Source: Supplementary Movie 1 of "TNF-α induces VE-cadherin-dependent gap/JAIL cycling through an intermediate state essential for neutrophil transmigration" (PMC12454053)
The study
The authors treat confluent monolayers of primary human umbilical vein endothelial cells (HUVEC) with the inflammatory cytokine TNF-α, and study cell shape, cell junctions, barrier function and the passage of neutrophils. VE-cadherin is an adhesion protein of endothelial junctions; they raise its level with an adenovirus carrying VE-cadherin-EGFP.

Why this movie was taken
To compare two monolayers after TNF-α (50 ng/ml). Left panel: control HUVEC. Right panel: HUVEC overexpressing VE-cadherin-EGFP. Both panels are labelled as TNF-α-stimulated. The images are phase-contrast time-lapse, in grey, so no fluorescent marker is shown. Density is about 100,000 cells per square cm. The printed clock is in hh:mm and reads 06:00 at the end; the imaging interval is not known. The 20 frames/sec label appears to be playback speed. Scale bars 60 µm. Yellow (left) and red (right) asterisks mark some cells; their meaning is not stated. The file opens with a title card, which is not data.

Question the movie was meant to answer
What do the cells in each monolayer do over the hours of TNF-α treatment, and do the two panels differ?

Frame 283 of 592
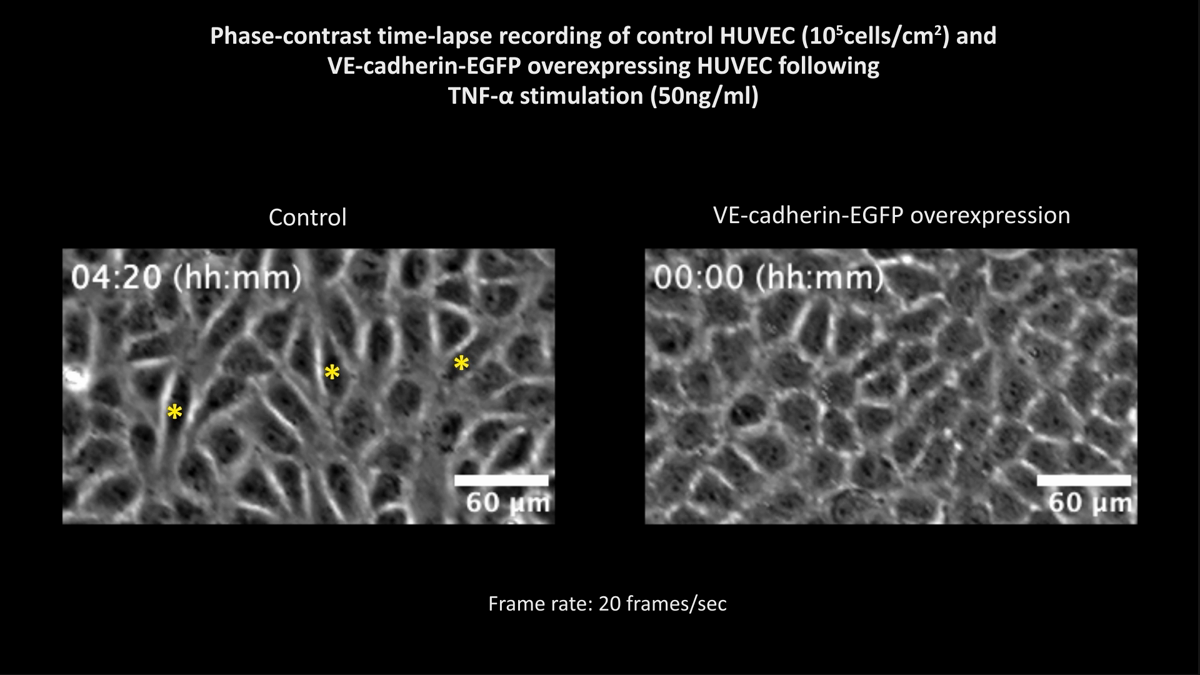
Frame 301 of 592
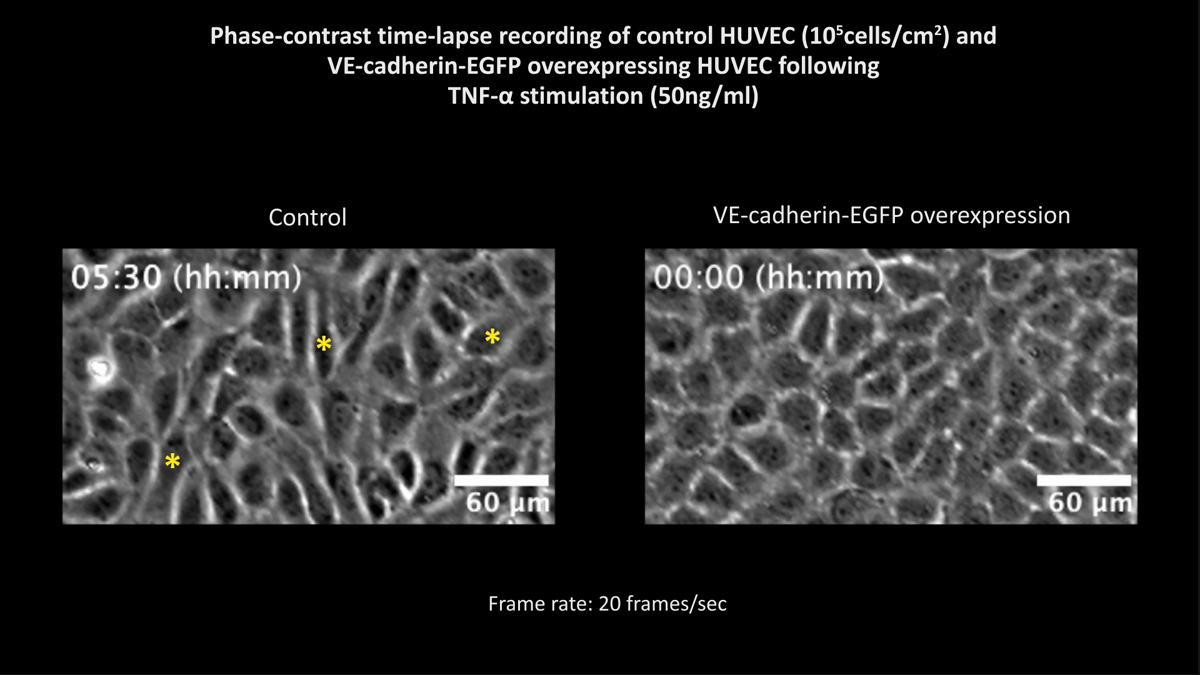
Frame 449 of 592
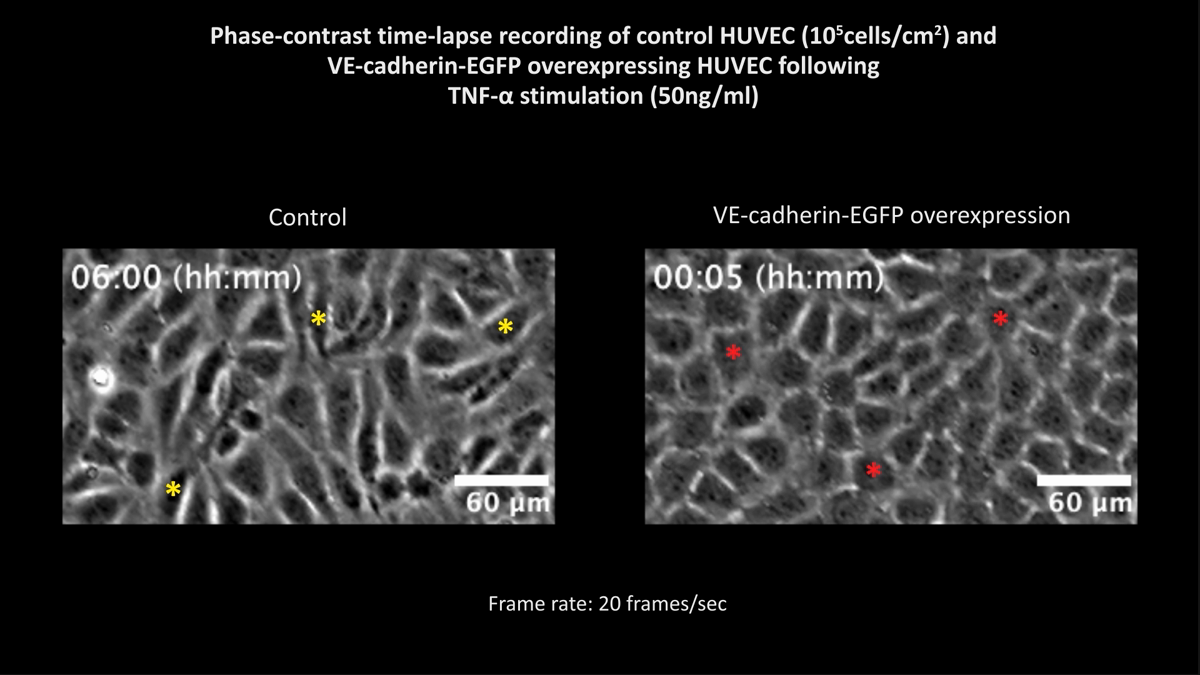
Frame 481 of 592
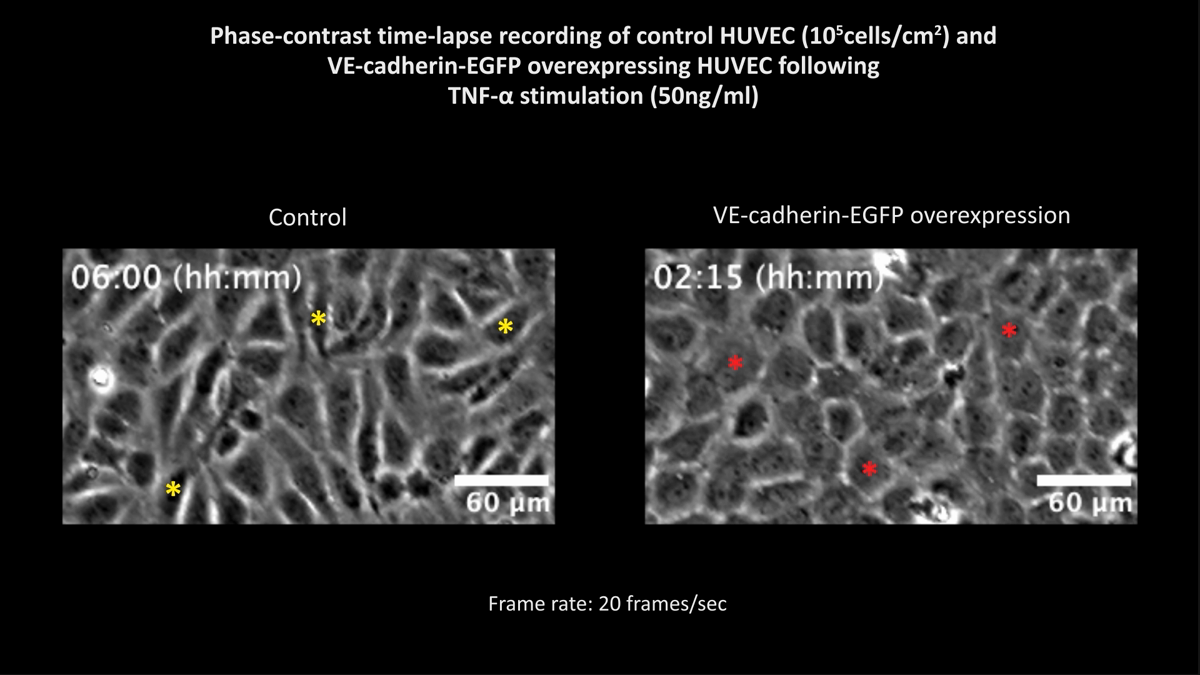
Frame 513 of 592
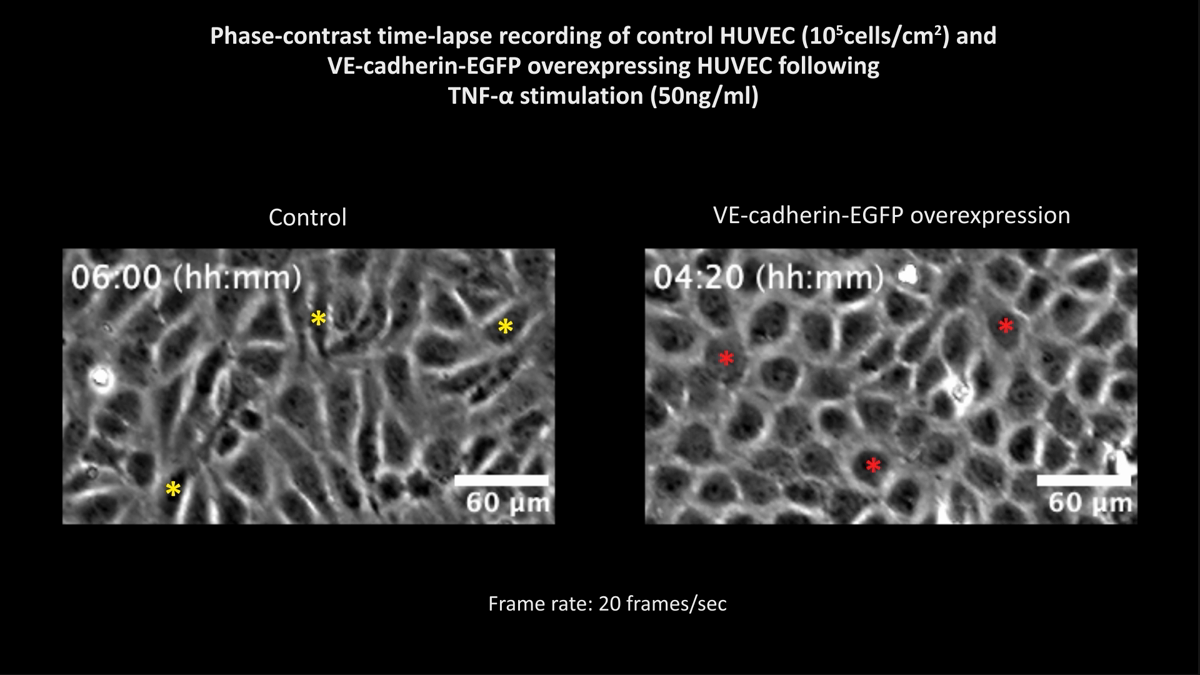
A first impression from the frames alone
A flat-then-thick step shared by both sheets, with the VE-cadherin-EGFP sheet about an hour later. Seen: by about 50 minutes the cells of each sheet are broad and flat with visible granules, and later most become dark ovals or polygons with strong halos within roughly 45 to 50 minutes. The control does this between 00:45 and 02:15; the overexpressing sheet is still flat at 02:15 and thick by 02:55 to 03:20. Known: Rho/ROCK contraction can thicken endothelial cell centres. Inference: the near-synchrony suggests a cue acting on the whole sheet, so TNF-α may first contract the monolayer in both conditions, with adhesion setting the timing and whether elongation follows. The VE-cadherin-EGFP cells would then be held at an intermediate stage. The background treats the phenotype as one change and does not mention such a step. A focus change in each recording is the main alternative.

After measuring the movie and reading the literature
TNF-treated cell sheets flatten, then look thicker
In one recording each, most tracked cells of a normal and a VE-cadherin-rich endothelial sheet given TNF-α lose and then regain optical contrast, as if flattening and then thickening, about 70 minutes later in the VE-cadherin-rich sheet; cell height was not measured.

What cannot be tested comes first: the files hold no height measurement, untreated sheet, EGFP-virus sheet or second recording of these hours. Everything below is one field per condition.

Seen: both sheets do what the first reader described, but the sequence is dark, flat, dark. Each begins with haloed, dark cell bodies at 15-30 minutes, loses contrast (trough at 45 minutes in control, 75-90 in VE-cadherin-EGFP), then darkens again. Among cells picked while flat, 20 of 29 control and 26 of 35 VE-cadherin-EGFP cells darken clearly; 1 and 3 do not darken at all. Median half-times are 88 and 158 minutes. My first counts were higher because I had picked cells that were already dark.

Is it focus? In a simplified simulation, defocus removes fine detail and never raises coarse contrast, while taller cells do raise it. The control change fits taller cells. The VE-cadherin change has the coarse gain plus lost fine detail, so some defocus is mixed in. Timing helps unevenly: 22 of 26 VE-cadherin cells fall outside the range expected of a shared time course, but only 7 of 20 control cells do. A field-wide optical change is therefore less firmly excluded in control. A real height change is my best reading at about 55%.

Untested is the mechanism. The paper finds that TNF-α first lowers myosin light-chain phosphorylation, at 10-20 minutes, with recovery between 50 and 180 minutes. So the idea that TNF-α first contracts the sheet runs against its data. Recovery of contractility could accompany the control step, but the early dark phase falls near the phosphorylation minimum, and phosphorylation was not measured in VE-cadherin-overexpressing cells.

One part stays interesting. The VE-cadherin sheet makes the step without moving more, and with only a small, temporary rise in dark-body aspect ratio; the control elongates only after four hours. If real, thickening is separable from elongation and motility. Whether VE-cadherin sets the lag cannot be judged from one sheet per arm.

The source paper already centres on a two-state response, plots a one-hour phase-contrast transient in motion, and says VE-cadherin excess restores an intermediate-like state. Its figures and scheme show no thickening step or lag; Fig S3 was unavailable. The nearest other paper, from the same group, shows a transient phase-contrast change under flow. This is a modest addition of a known kind. Autofocused quantitative phase imaging of untreated, EGFP and VE-cadherin-EGFP sheets, with and without TNF-α, would settle it.

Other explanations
1) Focus drift alone, about 18%. For: the dark-to-flat change in the first hour could be settling after medium addition; control drifts laterally about 4 px early; near-synchrony in control; blur in VE-cadherin cells; 'definite focus' is stated only for the fluorescence set-up; Fig 2b marks out-of-focus points in another recording. Against: band gains, asynchronous VE-cadherin cells (22/26), no clear loss of spot sharpness in control. Debris is inconclusive: it moves and saturates; one bottom clump blurs gradually, lowest after about 220 min.
2) Change in phase illumination (meniscus, condenser, condensation), about 12%. For: alters coarse contrast over the whole field; fits near-synchronous control. Against: VE-cadherin timing spread. Not testable here.
3) Real but not due to TNF-α (medium change, temperature, imaging), about 15%. For: no untreated sheet; the untreated aspect-ratio curve also dips slightly early (Fig S1c). Against: nothing decisive in the pixels.
4) For the lag only: batch, virus, density or dying cells rather than VE-cadherin; at least as likely as a VE-cadherin effect. The left panel is labelled 'Control', not EGFP virus; debris lies on the right.

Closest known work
Nearest: PMC12454053 (source, opened): same movie and two-state response; left as new is only the optical flat-to-dark step at 1-3 h and its later timing in the VE-cadherin sheet.
PMC13137838 (opened, passages): same group; shear stress gives a transient intermediate state in HUVEC with MLC dephosphorylation and a transient rise then loss of phase-contrast border contrast. Same kind of event; stimulus is flow, and no thickening step was seen in the passages read.
PMC4376850 (opened, passages): TNF on dermal microvascular cells gives about 5% TER gain over 40 min, ROCK-dependent leak to 2 h, a 1 h plateau, then a second leak. Similar timing, electrical, other cell type, no height.
PMC4760430 (not opened, search entry only): TNF changes glomerular endothelial shape through Rho and MLCK.

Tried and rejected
Selection bias: my first per-cell counts chose cells already dark at the plateau; rerun with flat-stage and late selection lowered them to 20/29 and 26/35 but kept the timing. 'Both sheets asynchronous': withdrawn for control (7/20 and 6/21 outside; the 12/22 appears only with plateau selection), kept for VE-cadherin. Repeated or spliced frames: only playback duplicates, apart from the last control frame. Contrast rescaling: bands change unequally. Tilted focus plane: no timing gradient. Spot sharpness: noisy in control, worse in VE-cadherin, against my reading. Debris sharpness: inconclusive. Early darkness loss does not predict later gain per cell (0.15, -0.17). Aspect ratio by threshold is coarse, about 40-45 bodies per frame, merging; it includes a small transient VE-cadherin rise. Searches on endothelial height or phase imaging after TNF gave no direct match.

